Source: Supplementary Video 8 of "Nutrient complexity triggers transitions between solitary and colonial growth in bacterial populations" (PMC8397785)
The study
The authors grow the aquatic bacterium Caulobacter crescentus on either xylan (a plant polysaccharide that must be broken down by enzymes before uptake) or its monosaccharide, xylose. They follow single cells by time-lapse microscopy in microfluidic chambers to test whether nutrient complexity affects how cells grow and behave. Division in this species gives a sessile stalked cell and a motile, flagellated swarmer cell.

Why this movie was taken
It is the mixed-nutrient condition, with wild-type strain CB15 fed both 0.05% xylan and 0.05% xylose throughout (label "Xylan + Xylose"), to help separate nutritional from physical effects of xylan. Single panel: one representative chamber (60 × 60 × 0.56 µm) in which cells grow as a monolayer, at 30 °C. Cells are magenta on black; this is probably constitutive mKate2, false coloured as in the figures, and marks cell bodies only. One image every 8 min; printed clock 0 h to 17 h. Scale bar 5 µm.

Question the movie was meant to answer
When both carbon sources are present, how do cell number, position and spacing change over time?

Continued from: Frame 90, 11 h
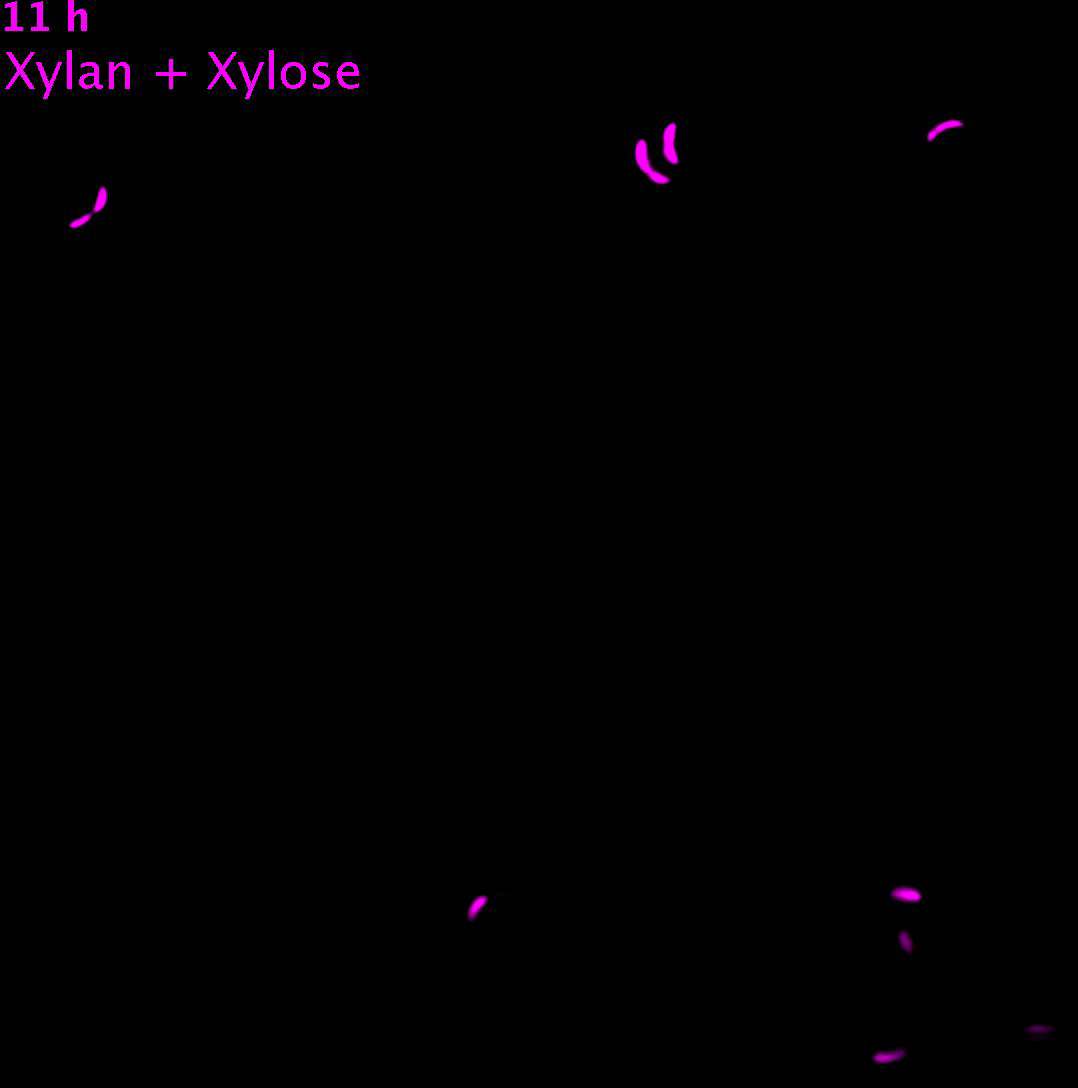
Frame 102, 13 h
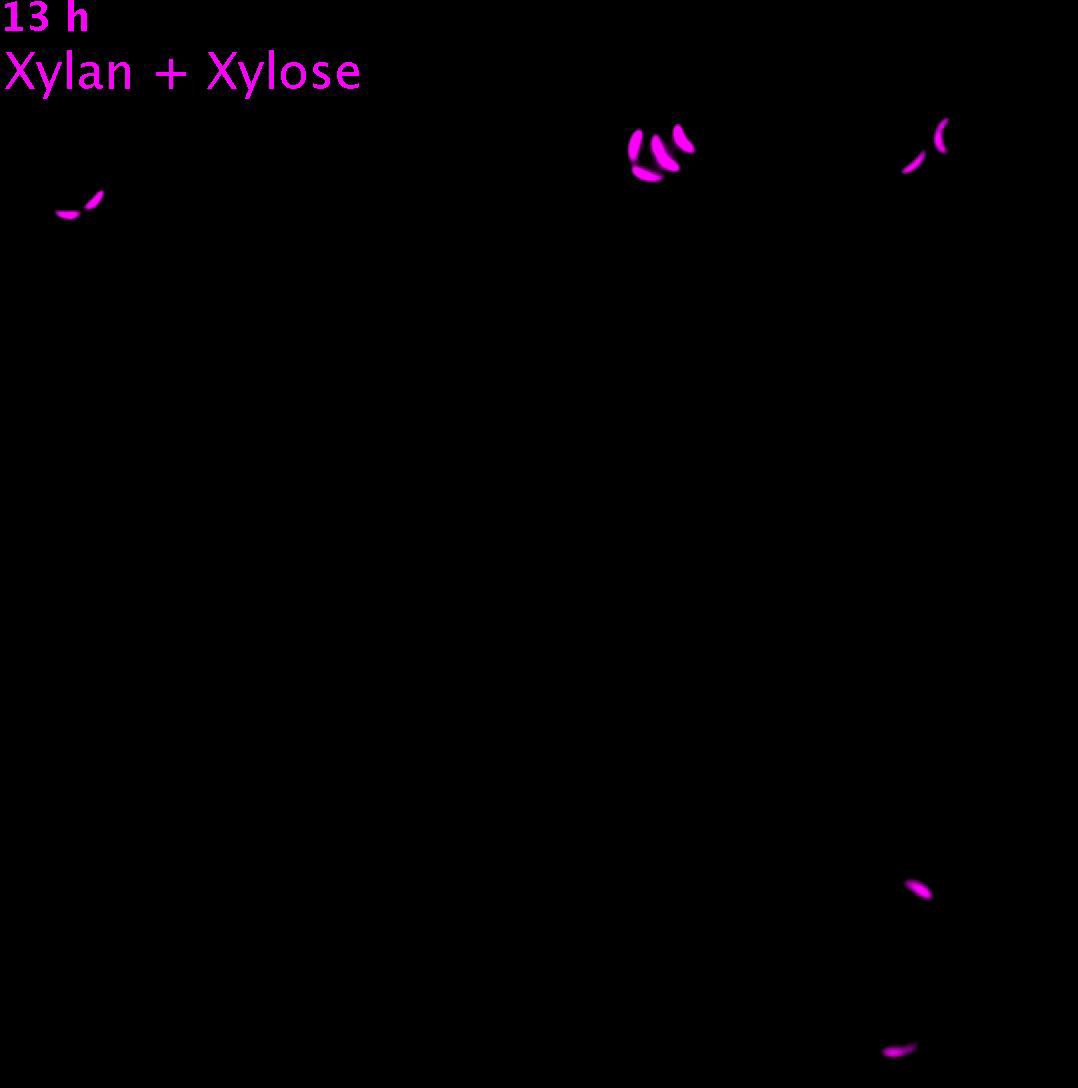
A small lineage cluster is now forming around the upper-middle mother, while the other lineages mostly still shed daughters. The daughter retained earlier divides in place, and both her products stay and lengthen, so she became a settled, reproducing cell. The mother loses another newborn but divides again, making four close bodies. Attachment is the likely cause, though trapping is possible; because only this site clusters, xylan is not simply gluing all newborns.

The upper-left sister swings to lie against its partner, stays for about half an hour and leaves, and the remaining cell soon divides again. The lower-right lineage loses two bodies and the bottom-edge cell one. The upper-right sisters stay hinged for nearly an hour while both keep their places, the longest delay so far. Then one body stays while another lies on its opposite side, either the sister swung around or a newcomer.

The lower-middle mother vanishes early and does not return. Its neighbours remain visible, so detachment is more likely than focus, and anchoring is probably not permanent. Residents therefore rise locally, while most of the chamber stays empty.

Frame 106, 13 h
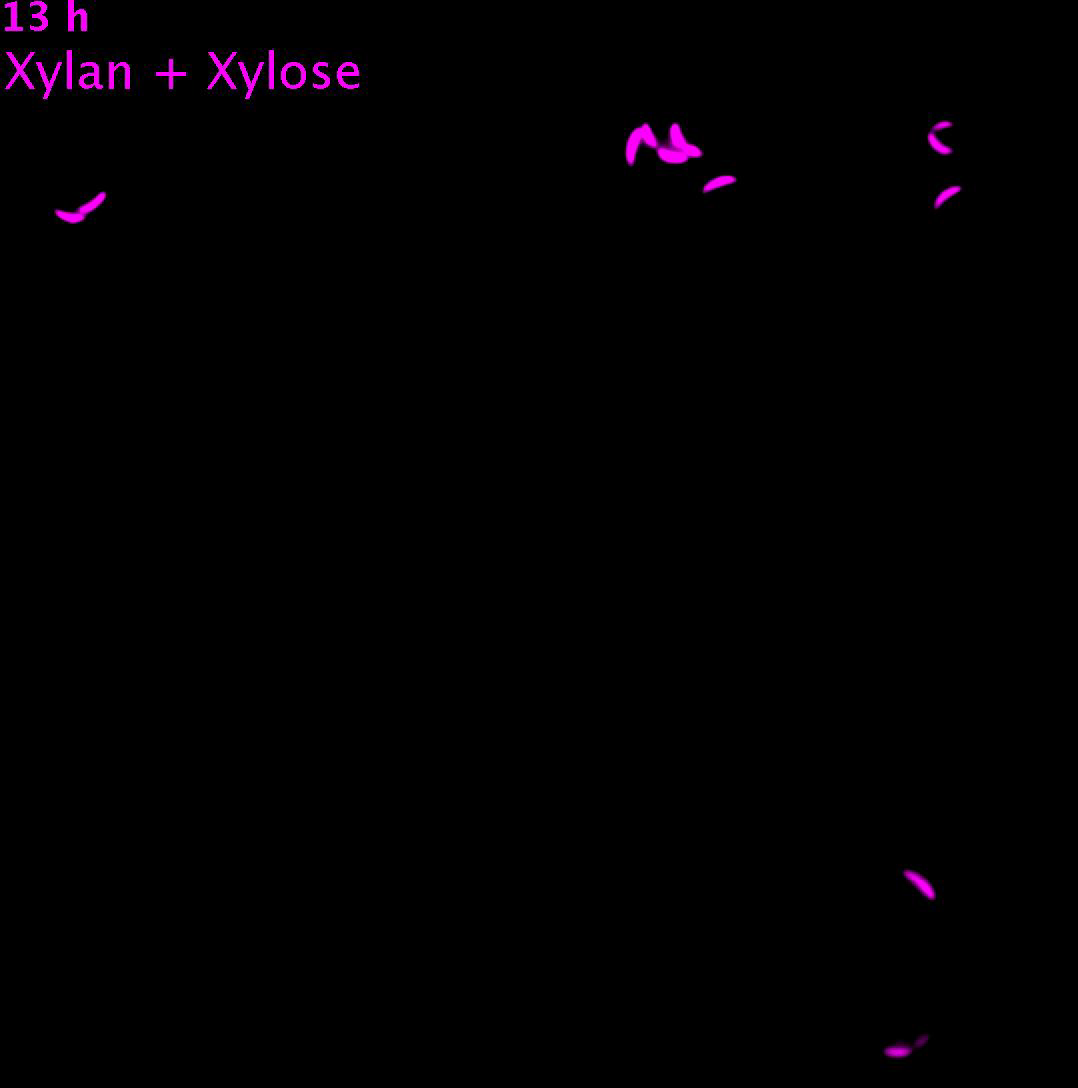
Newborns are now staying close to home: in this half-hour no daughter clearly leaves, so growth is starting to add residents near their mothers. In the upper-middle cluster, one cell buckles at its waist and probably divides, its halves ending beside different neighbours, while the right-hand cell is constricting or dividing. The lowest member swings outward, then lies apart from the group. It may have let go of a weak attachment or be pivoting on an unlabelled stalk, so these neighbours are not rigidly glued.

The upper-right companion shifts in one step to about a body length or more from the resident, then holds that place for about 24 min, suggesting attachment or trapping rather than free swimming. The curved resident lengthens and hinges sharply at a new division site.

The upper-left sisters both grow while remaining together, and the lower-right cell lengthens. The bottom-edge cell tilts at a waist as one half dims, through focus or departure. Clustering therefore remains local, and its cause is unresolved.

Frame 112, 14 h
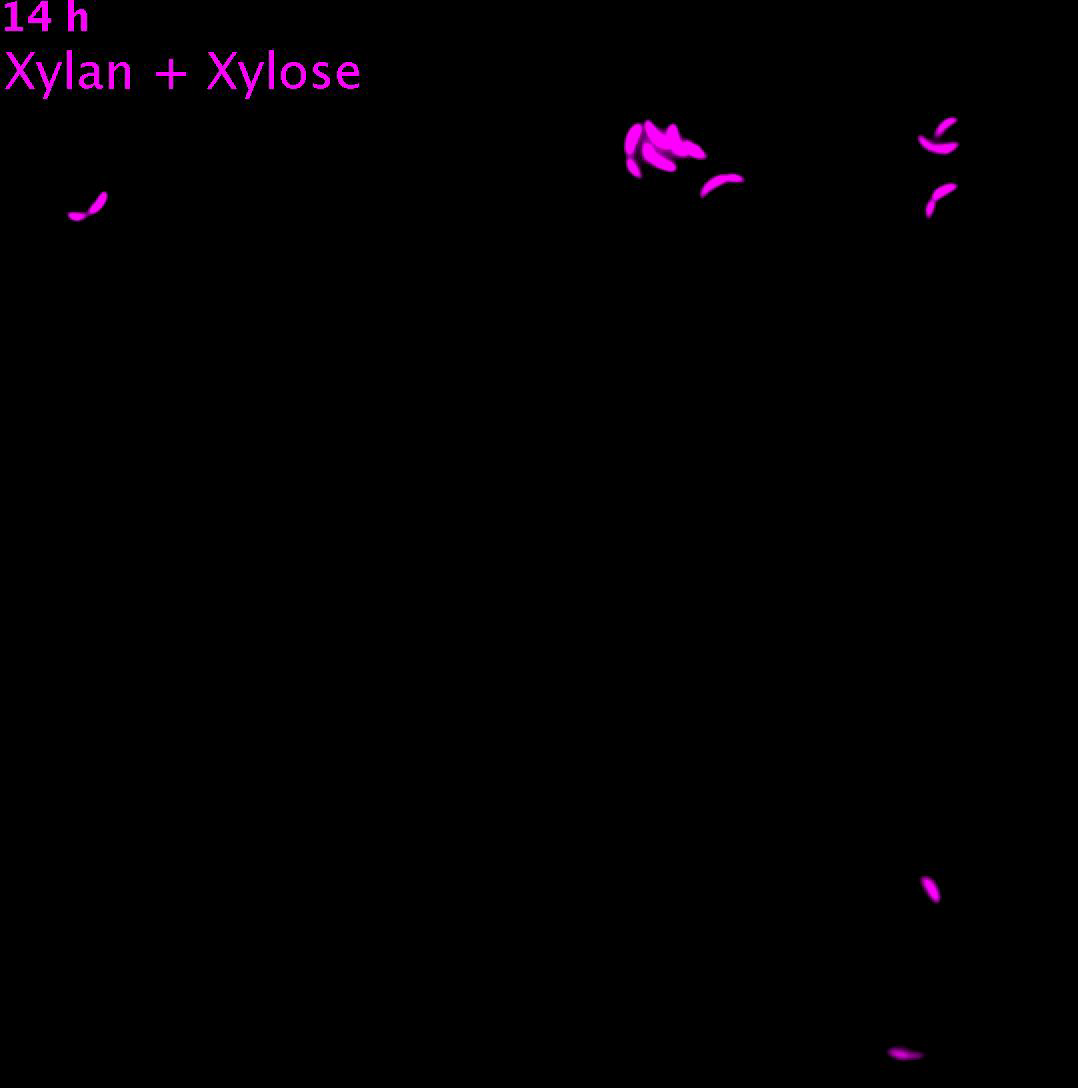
Retention is now producing resident families at the upper-middle and upper-right sites, while the isolated mothers still shed daughters. In the upper-middle cluster, newborns separate but stay. The right-hand pair comes apart early, the sharply bent pair on the left then splits and one half swings inward, and the outermost left cell finally constricts or divides. About six bodies now lie side by side, and the outlying member lengthens into a crescent without leaving.

The upper-right resident has divided, and both sisters remain and grow. Its displaced companion also lengthens and forms a waist, so it is a settled, reproducing cell rather than a swimmer, probably held by its own holdfast, though trapping remains possible.

By contrast, the upper-left cell loses a sister at once, yet is constricted again about 40 min later. The lower-right cell sheds its upper half, and the bottom-edge cell's dim half disappears, through release or focus. With the medium shared, this patchiness points to variable attachment or local confinement rather than uniform gluing by xylan.

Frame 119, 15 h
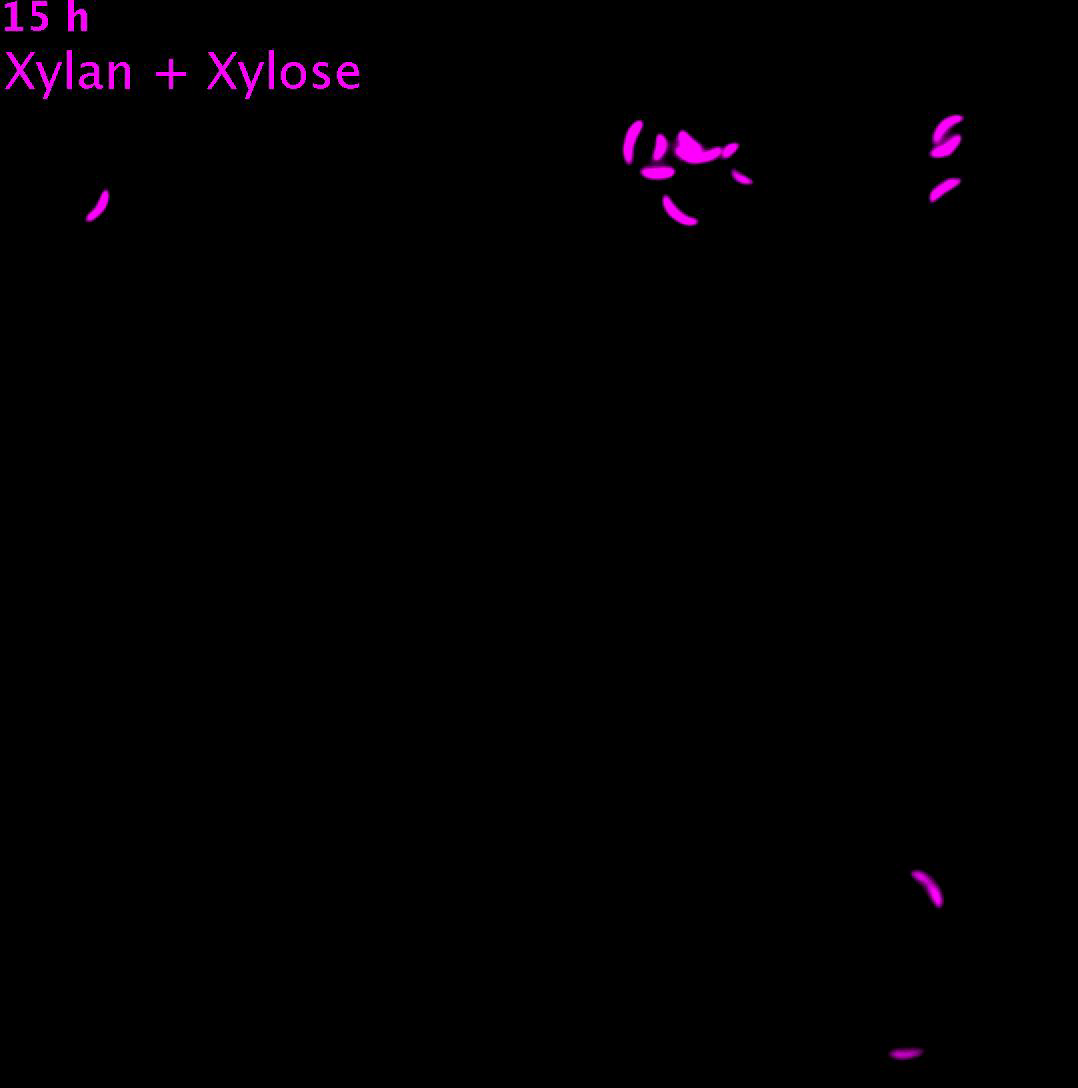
The upper-middle family is loosening rather than packing tighter, and most families are again shedding newborns, so dispersal continues even among settled cells. Early on, the group loses its right-hand body and then the small lower-left daughter, which first swings outward. Neighbours then rearrange, and within a single 8-min step the group opens into spaced bodies. Pushing by growth, weak attachments giving way or a passing disturbance could each cause this; a xylan matrix gluing cells side by side would hardly allow it.

The outlying crescent divides. Its smaller daughter remains nearby for about 40 min, while the larger cell abruptly flips orientation near one end, perhaps pivoting on its stalk, though exchange with a cluster cell is possible.

At the upper-right, the companion and curved resident each release a daughter, leaving three residents, the uppermost lengthened. The upper-left sister stays hinged for roughly 40 min, then leaves. The lower-right cell regrows after its last release. Attachment therefore retains some newborns locally without producing a compact colony.

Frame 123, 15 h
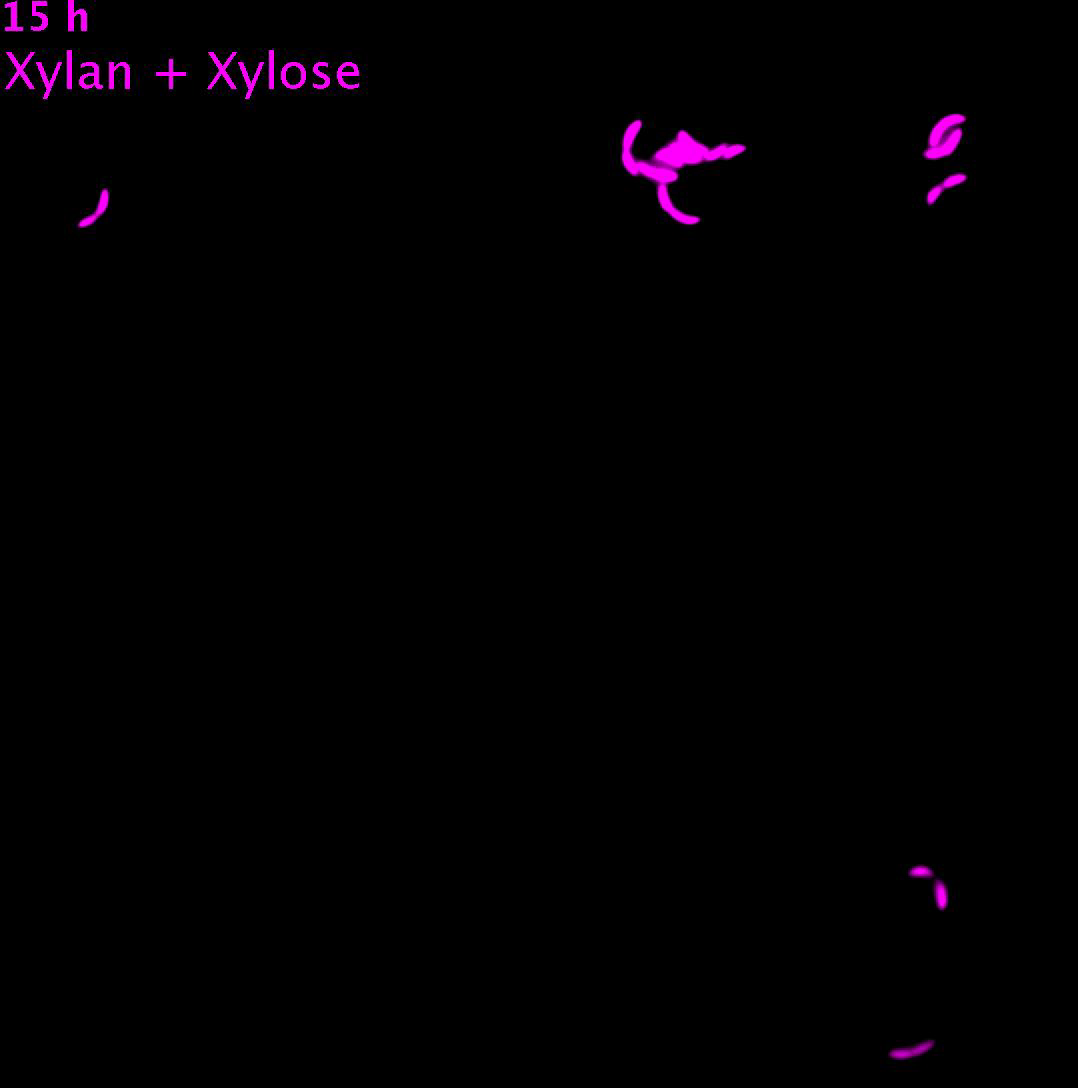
Growth, together with one cell pivoting, is drawing the upper-middle family back together, so its earlier loosening was temporary. The short body beside the left crescent abruptly swings toward the central group within one 8-min step and then stays there, as a cell tethered at one pole could do; a push or flow could have turned it. The left and lower crescents then lengthen until they appear to touch the horizontal cell between them. Contact here therefore need not mean xylan adhesion. The small separate body to the right holds its place for at least 24 min, then disappears, most likely a late-departing daughter.

At the upper-right, the top two cells grow and come to lie closely side by side, while the lowest pinches sharply. The lower-right cell constricts midway through the interval, and its angled halves now look separated but have not dispersed. The upper-left cell is also elongated and waisted, and the bottom-edge cell lengthens. Most lineages are thus growing or preparing newborns, with no sign of slowing where neighbours are absent.

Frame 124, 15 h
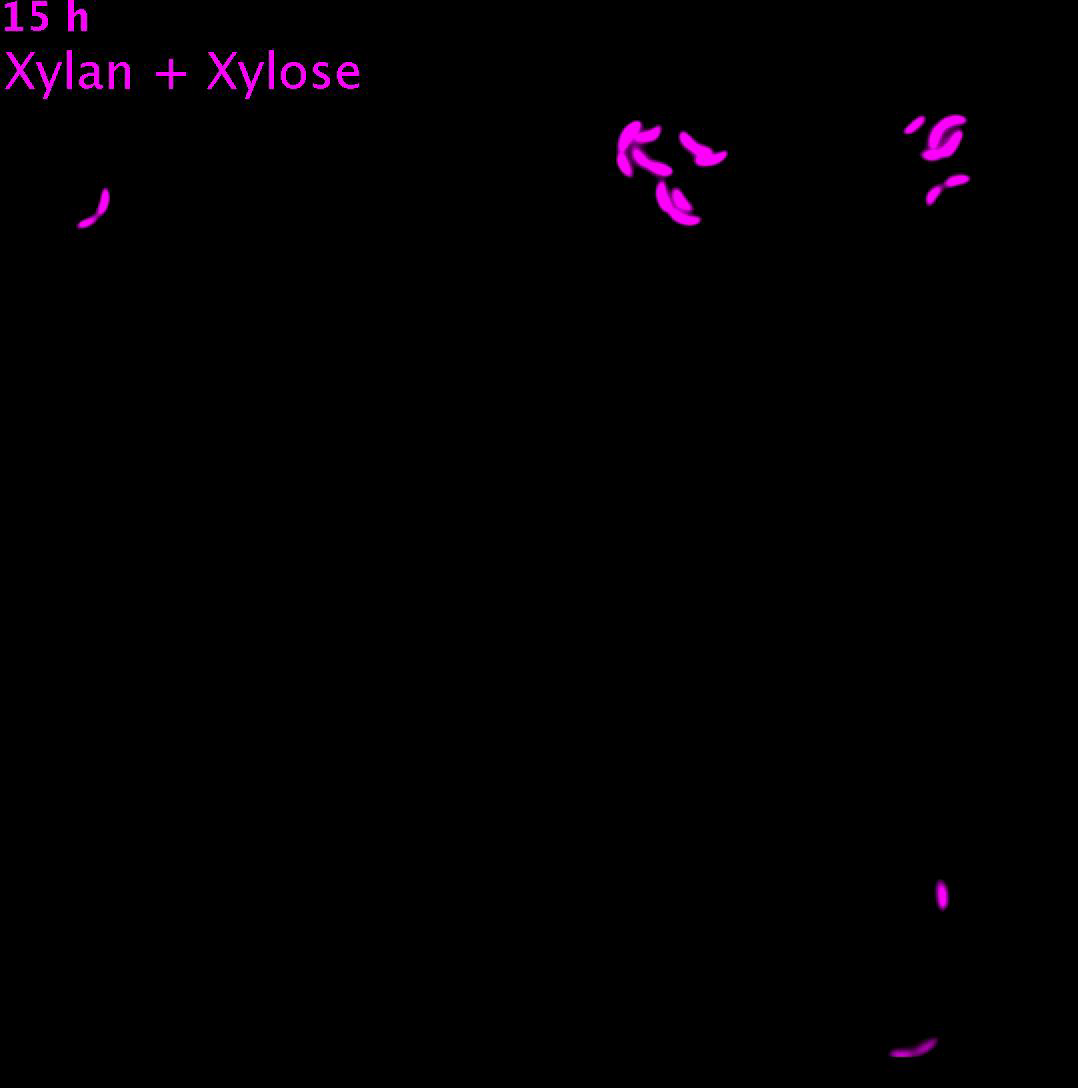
The upper-middle family opens again within a single 8-min step, so the contacts seen just before were short-lived and growth had not made a compact colony. The dense central group comes apart: two bodies remain joined at an angle on the right, while short bodies now lie against the left crescent and inside the curve of the lower one. These were probably neighbours that swung or were carried there, though newborn or arriving swarmers are possible. The left crescent, horizontal cell and lower crescent largely keep their places, as expected if anchored cells stay while loosely held neighbours move. Flow could also have scattered the group, but a xylan matrix binding all cells would resist this.

The lower-right mother loses its angled half, so release continues. A small body appears beside the upper-right pair; it may be a swarmer from the dispersing group, but one frame cannot show whether it has attached. The lowest cell there and the upper-left cell remain constricted.

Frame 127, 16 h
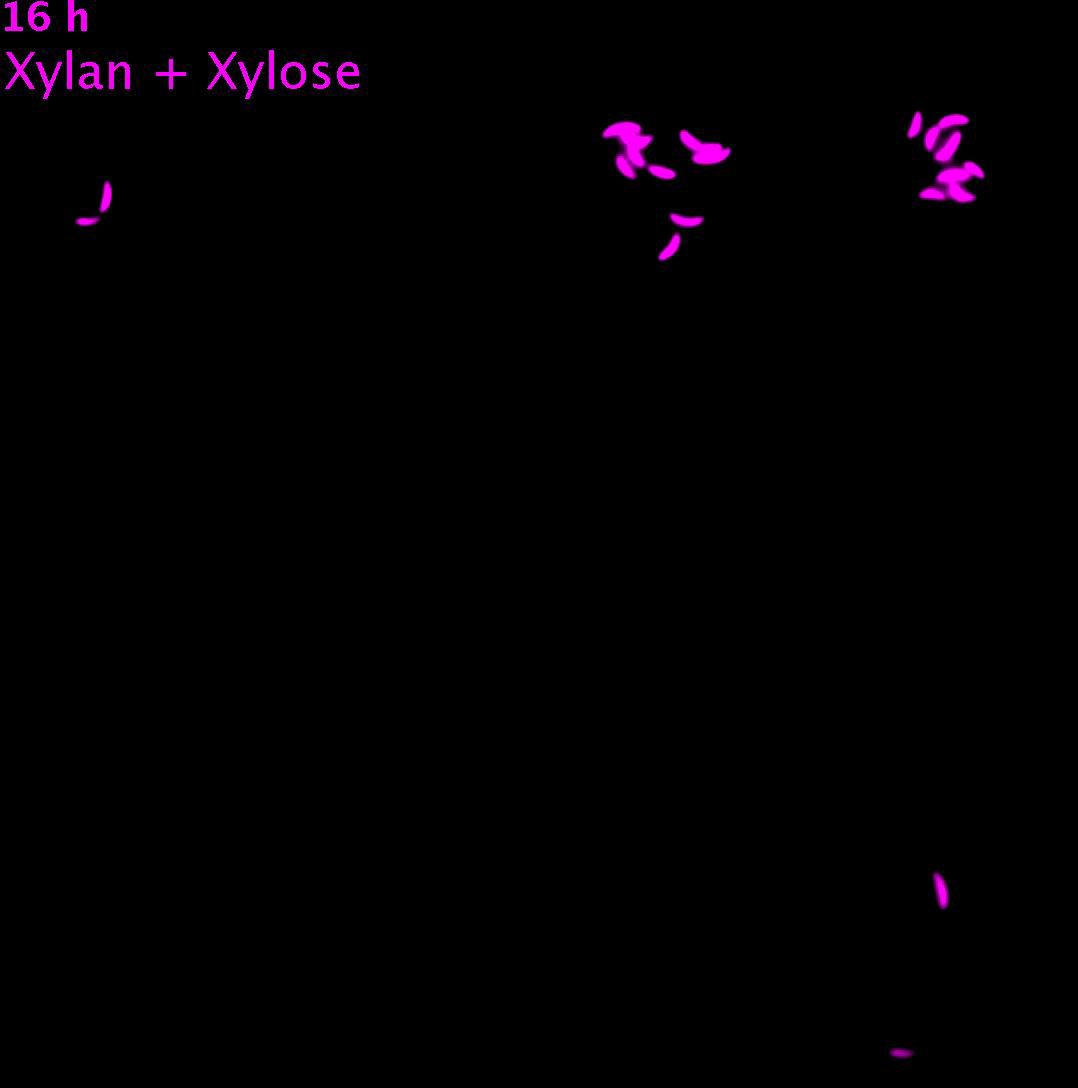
Division is now adding residents at both upper families, because many newborns stay close while the isolated mothers keep to their usual cycle. At the upper-right, the small newcomer turns but holds its place for about 24 min, so it has probably attached, though trapping is possible. The hinged lowest pair separates, and the two cells above also divide or come apart. Another small body appears between the families for one frame, then an extra one lies by the lowest pair, perhaps the same swarmer arriving. About eight bodies remain, so both births and immigration may build this group.

In the upper-middle family, the small body inside the lower crescent leaves as that crescent splits. One half later swings to its sister's other side, and the left crescent also swings abruptly, as loosely tethered cells could. The horizontal cell divides without dispersing.

The upper-left sisters separate but linger, the lower-right cell lengthens, and the bottom-edge cell's brighter half disappears, probably a released daughter. Clustering stays local and mobile.

